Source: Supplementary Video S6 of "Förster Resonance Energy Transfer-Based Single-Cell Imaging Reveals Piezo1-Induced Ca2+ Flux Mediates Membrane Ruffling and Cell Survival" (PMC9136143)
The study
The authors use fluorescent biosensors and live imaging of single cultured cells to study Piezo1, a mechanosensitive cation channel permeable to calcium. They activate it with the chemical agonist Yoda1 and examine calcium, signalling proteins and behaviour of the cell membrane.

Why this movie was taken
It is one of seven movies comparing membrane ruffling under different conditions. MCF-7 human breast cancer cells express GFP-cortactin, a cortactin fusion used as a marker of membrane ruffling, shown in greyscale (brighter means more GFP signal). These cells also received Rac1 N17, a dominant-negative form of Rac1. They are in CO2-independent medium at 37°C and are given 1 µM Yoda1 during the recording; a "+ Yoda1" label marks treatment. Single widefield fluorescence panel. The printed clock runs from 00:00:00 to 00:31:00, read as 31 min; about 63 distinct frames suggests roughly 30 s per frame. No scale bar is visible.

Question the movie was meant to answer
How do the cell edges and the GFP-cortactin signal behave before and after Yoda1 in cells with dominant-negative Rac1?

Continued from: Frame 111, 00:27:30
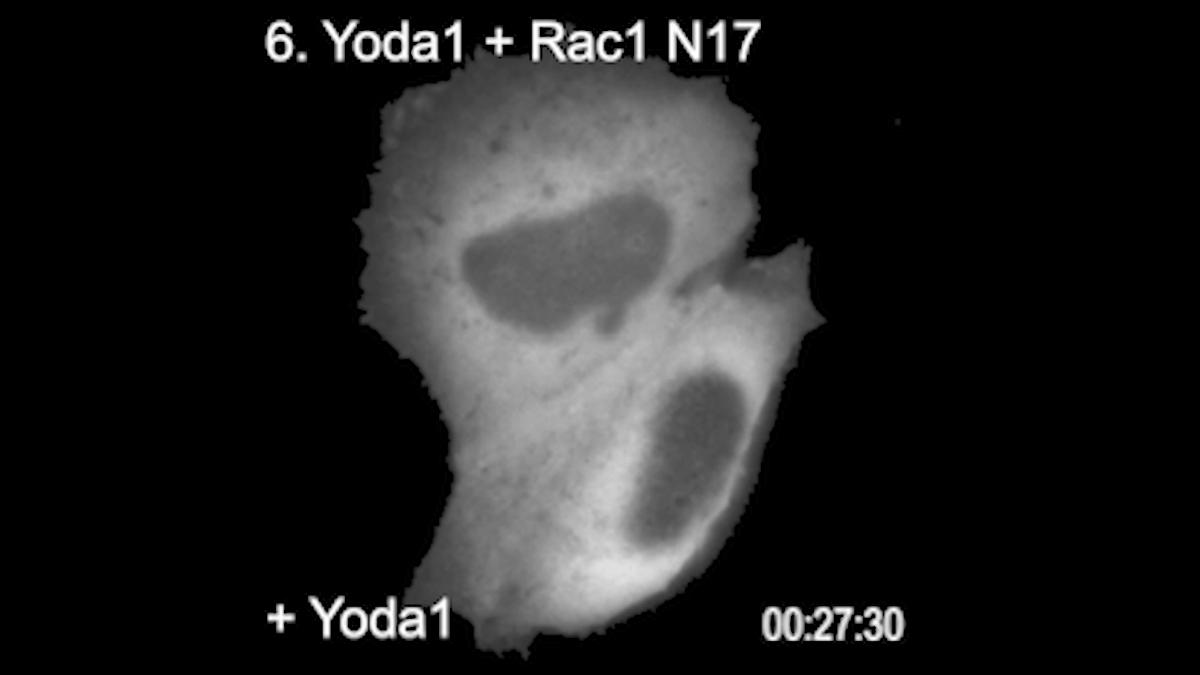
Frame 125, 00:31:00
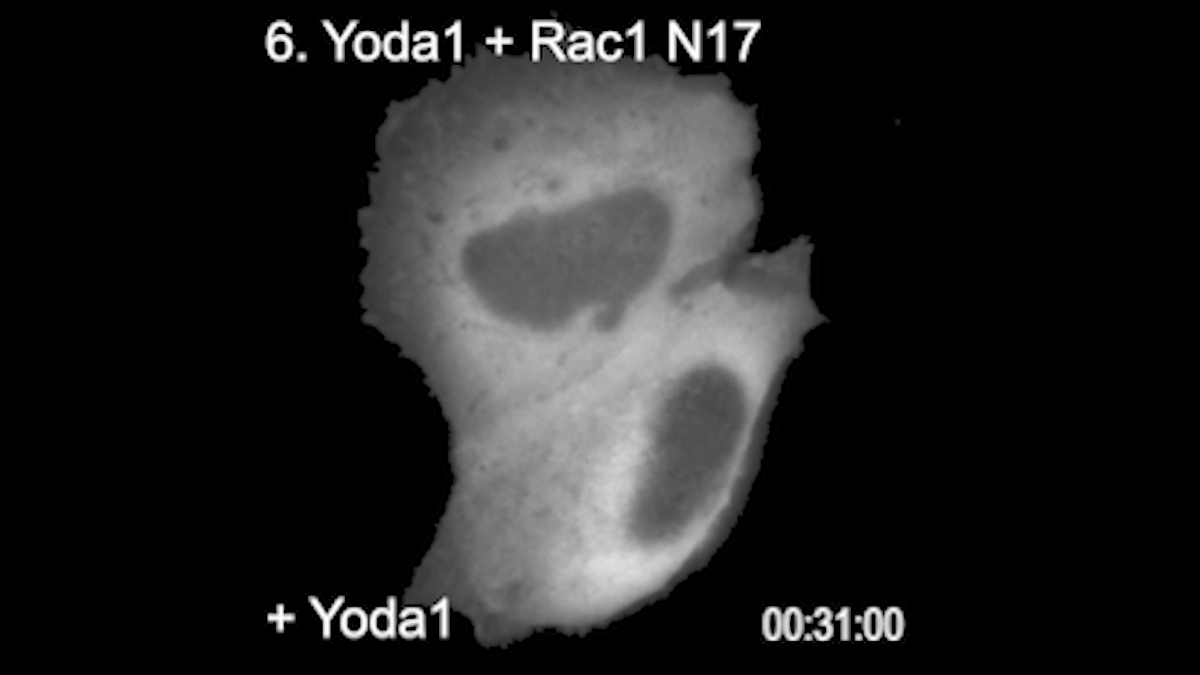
Twenty-six minutes after the Yoda1 label appeared, the cells finish the recording without building an extended ruffle, though the upper cell is not unchanged. The flank above its cleft now carries about a quarter more GFP-cortactin signal than before the label and bulges outward in shallow rounded lobes, formed mostly after 00:28:00, while the opposite flank has dimmed by about 5% and drawn in slightly. The signal rises across the whole flank and no bright rim forms at its margin, so that side is more likely thickening, as cytoplasm shifts toward the cleft, than building a cortactin-rich ruffle. Membrane height is not measured, so this remains a guess.

At the shoulder, cortactin gathers into a short bright band on the margin near 00:30:00 and fades again by the end, one more cycle of the turnover seen before treatment. The lateral spike blunts. In the lower cell, the toothed basal foot draws back into a smoother, rounder margin, so its late gain was brief.

The pair covers almost the same area as before treatment, whereas cells in two companion recordings given Yoda1 without Rac1 N17 end about 17% and 32% larger, with cortactin-bright ruffles along the way. That supports Rac1 being needed between Piezo1 activation and branched-actin assembly, but with one recording per condition and no calcium readout here it does not prove it.

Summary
Yoda1 opens Piezo1 and lets calcium in. Ruffling then needs branched actin, which active Rac1 normally promotes through WAVE and Arp2/3; cortactin binds Arp2/3 and stabilises these branches (PMC10613254). Rac1 N17 should weaken this route by trapping Rac1's exchange factors. Calcium, Rac1 activity and actin are not measured here.

Before treatment (00:00:00 to 00:05:00), the two touching cells kept cortactin mostly in the cytoplasm and held pointed, concave edges, with minor turnover at the upper cell's shoulder. After the Yoda1 label appeared at 00:05:00, small extensions and withdrawals continued for 26 minutes, and the area of the pair stayed within about 2% of baseline. The upper cell's shoulder gathered and lost a small cortactin-rich patch repeatedly. Its lateral point became a cortactin-rich cluster from about 00:13:00 and sent out a long spike by 00:17:30 that soon withdrew, and a frilled lobe at the cleft peaked near 00:22:00. The lower cell lost a small lobe by 00:17:30 and grew and withdrew a short spike between about 00:24:00 and 00:27:30. One slow change did accumulate: the upper cell's flank above the cleft brightened by about a quarter and bulged outward, without a cortactin-rich rim. The cells kept local edge motility but never organised it into sustained ruffling.

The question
With Rac1 N17, the edges make small local extensions and withdrawals before and after Yoda1, cortactin gathers only in small patches, and no sustained ruffle forms. The movie answers this descriptive question clearly for this pair. The frame at 00:00:00 shows the resting state, 00:05:30 the first half minute of treatment, and 00:15:30, 00:23:30 and 00:31:00 the lack of an extended ruffle. The companion recordings strengthen the causal reading. Cells given Yoda1 without Rac1 N17, in one case with calcium specified in the medium, began to spread within about 2 to 4 minutes, formed cortactin-bright ruffles and ended about 17% and 32% larger. A RhoA N19 cell also ruffled and ended about 9% larger. A Piezo1-knockdown cell ended only about 3% larger. This fits Rac1 acting between Piezo1 and ruffling. It remains one recording per condition, with no calcium readout, so weak Piezo1 activation or a naturally quiet pair cannot be excluded. The link also depends on cell type: in A431 cells, Yoda1 instead blocked EGF-driven ruffling and Rac1 activation (PMC9012786).

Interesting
First, the upper cell's shoulder patch forms and disappears repeatedly at one site, before and after Yoda1, being brightest near 00:00:00, 00:05:00, 00:10:00, 00:13:30, 00:20:30, 00:24:30 and 00:30:00. It could be a protrusion hot spot using residual Rac1 or another route, such as Cdc42. I am confident of the recurrence and unsure of the cause. Imaging F-actin with Rac1 and Cdc42 biosensors, then inhibiting Arp2/3 or formins, would test this.

Second, the upper cell's flank above the cleft is steady before the label and then gains about 25% signal by the end, while the opposite flank loses about 5% and total brightness holds. This may be thickening as cytoplasm shifts toward the cleft, a slow calcium or contractile effect that does not need Rac1, or chance polarisation. I am confident of the gain and unsure of the cause. An inert cytosolic volume marker alongside GFP-cortactin, with vehicle controls, would separate thickness from recruitment.

Third, the notch between the upper cell's nucleus and its small bud deepens between about 00:08:00 and 00:14:00 and then holds, while the ridge along the shared border fades, is hardest to see from about 00:19:30 to 00:23:30, and partly returns as a thin line. Both may reflect changing tension or membrane overlap between the cells, but tilt and focus could contribute and my confidence is low. Confocal stacks with lamin, E-cadherin and membrane labels, with untreated controls, would test it.

